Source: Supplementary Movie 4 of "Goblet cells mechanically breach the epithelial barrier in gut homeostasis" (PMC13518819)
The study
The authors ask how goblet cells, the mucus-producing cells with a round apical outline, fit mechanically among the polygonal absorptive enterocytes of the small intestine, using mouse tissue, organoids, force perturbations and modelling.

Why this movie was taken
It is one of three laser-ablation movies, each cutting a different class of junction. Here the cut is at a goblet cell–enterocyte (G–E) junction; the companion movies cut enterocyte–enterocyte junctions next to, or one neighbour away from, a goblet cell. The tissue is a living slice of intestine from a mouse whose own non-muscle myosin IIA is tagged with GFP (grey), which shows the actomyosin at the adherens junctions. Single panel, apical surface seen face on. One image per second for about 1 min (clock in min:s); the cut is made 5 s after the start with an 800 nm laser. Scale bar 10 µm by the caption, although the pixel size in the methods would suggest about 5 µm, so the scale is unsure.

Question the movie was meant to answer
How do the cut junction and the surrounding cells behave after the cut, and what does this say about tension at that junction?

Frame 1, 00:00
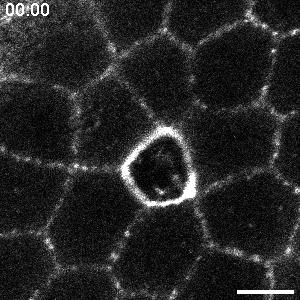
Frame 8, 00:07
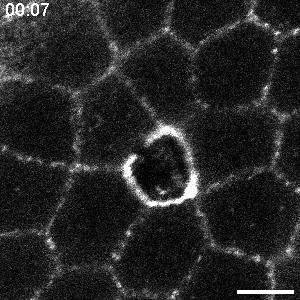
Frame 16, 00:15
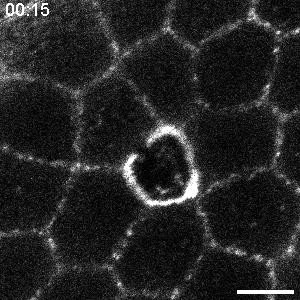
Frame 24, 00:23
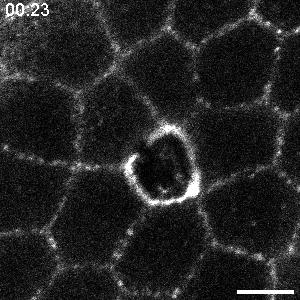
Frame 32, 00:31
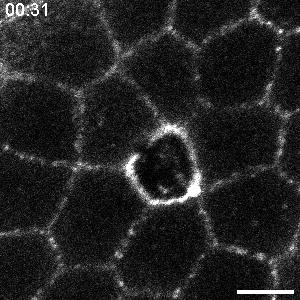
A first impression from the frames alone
The junction with the most myosin IIA hardly recoils when its belt is interrupted. The frames show a dense myosin IIA belt with a lasting gap from 00:05, yet the flanking corners do not part measurably by 00:15 and end only about 2.5% further apart, against about 0.5% for the sheet. From other epithelia, junctional myosin often goes with junctional tension and fast recoil. Inference: this belt's myosin may be uncoupled from line tension, because its motors are weakly engaged, because it is anchored along its length, or because a stiff internal scaffold such as the theca carries the load. It could act as a stiff rim rather than a taut cable. Bleaching without severing is the main rival.

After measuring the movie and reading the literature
Bright goblet-cell belt barely recoils when cut
In the one movie available, the myosin-rich belt around a gut goblet cell hardly springs apart when a laser interrupts it; the source paper already reports this and attributes it mainly to inactive myosin, although the movie alone cannot tell a true cut from a bleached spot.

First, what cannot be shown: this movie has one label and one image per second, so it cannot prove that the goblet belt was severed and not bleached. I could not open Fig. 3, where the paper plots the experiment.

A goblet cell wears a bright collar of myosin IIA where it meets its absorptive neighbours. One might expect a taut cable that springs open when cut. In the one goblet-enterocyte cut available (1 of 1), it does not. The collar loses a segment at frame 6 and stays dark there for the rest of the minute. The corners on either side change by -0.15% at 10-14 s, inside the range of uncut point pairs. The tracker would have seen a step of about 1 px, or 2%. By 55-59 s the corners are about 2.4% further apart, against 0.7% for the sheet, but this ranges from 1.1 to 3.5% with window size and its low end is within noise.

In the companion movies, one cut each, the junction beside a goblet cell opens 1.3% and the one a neighbour further away 4.8%. The E-E2 junction thus separates most, in the direction the paper states. Against that, none of the three, including the supposedly fast one, recoils above noise in the first 10 s. These movies therefore illustrate slow separation and not the ten-fold difference in initial speed. With one cut per class I claim nothing about the averages.

Gap width does not decide between cutting and bleaching: it grows 1.0 px by one method and 3.2 px by another, while one stub dims. The authors themselves note that ablation bleach partly hides a small recoil.

The cause is inferred, not seen. The paper reports enriched NMIIA, undetectable active myosin and low recoil at this boundary, and concludes that tension there is not elevated. Its review file says that myosin accumulation need not mean tension, and its Discussion suggests a passive scaffold. That supports the reader's 'weakly engaged motors'. It is not complete: junctions beside the goblet cell recoil as little although their active myosin matches that of distant ones, and the paper elsewhere infers a tensile goblet boundary from its smoothness. The stiff-rim, anchoring and theca versions are untested.

Nearest known work is the source paper itself. Xenopus anillin work (PMC6424563) likewise shows recoil departing from a tension marker, by another mechanism.

Verdict: correctly seen, already reported and largely explained in the source paper; low interest.

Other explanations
Shares are for main cause.
1. Bleaching or incomplete severing of a thick bright belt, 25%. For: gap near final width within one frame; no early corner movement in any of 3 movies; authors mention 'the junctional bleach associated with laser ablation' and small recoil. Against: no refilling in 55 s, but slow turnover would look alike; E-E2 separates late, though that junction is thinner and dimmer, so it does not prove the thick belt was cut.
2. Compression by the goblet cell offsets line tension nearby, 12%. For: E-E1 is low too. Against: no local stress measured in this movie.
3. Stiff rim, anchoring along its length, or theca bearing load, 10%. For: outline of the ring is largely kept; paper speculates about passive scaffolding. Against: nothing measures stiffness, F-actin, keratin or microtubules at the cut.
4. Drift, focus or display artefact, 3%. Against: affine correction and uncut pairs.

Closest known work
PMC13518819 (source, opened): same movie, observation and main explanation; its scaffold remark also covers most of the stiff-rim idea. Left as new: nothing in the observation; only the untested question of severing and of what bears load.
PMC6424563 (passages opened): Xenopus anillin. Same: junction recoil can run opposite to a molecular marker of tension (vinculin). Differs: tissue, molecule, and a medial-apical network mechanism.

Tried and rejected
Checks placed the corners of Movies 5 and 6 about 15 px off (frame-sheet header ignored for Movie 6) and made E-E2 look like the others; replaced by a check. The main-movie corners were right in all calls. Kelvin-Voigt fits gave time constants of 64-279 s with large errors, unlike the roughly 50 s plateau in Methods, so no initial speed is quoted. Polar gap angles drift with the sheet. My earlier statement that the gap hardly widens is withdrawn: two methods disagree (1.0 and 3.2 px). In companions the gap is flat for E-E1 (22.0 -> 22.0 px) and noisy for E-E2 (25.0 -> 28.8 px). Searches returned no other goblet-junction ablation paper.

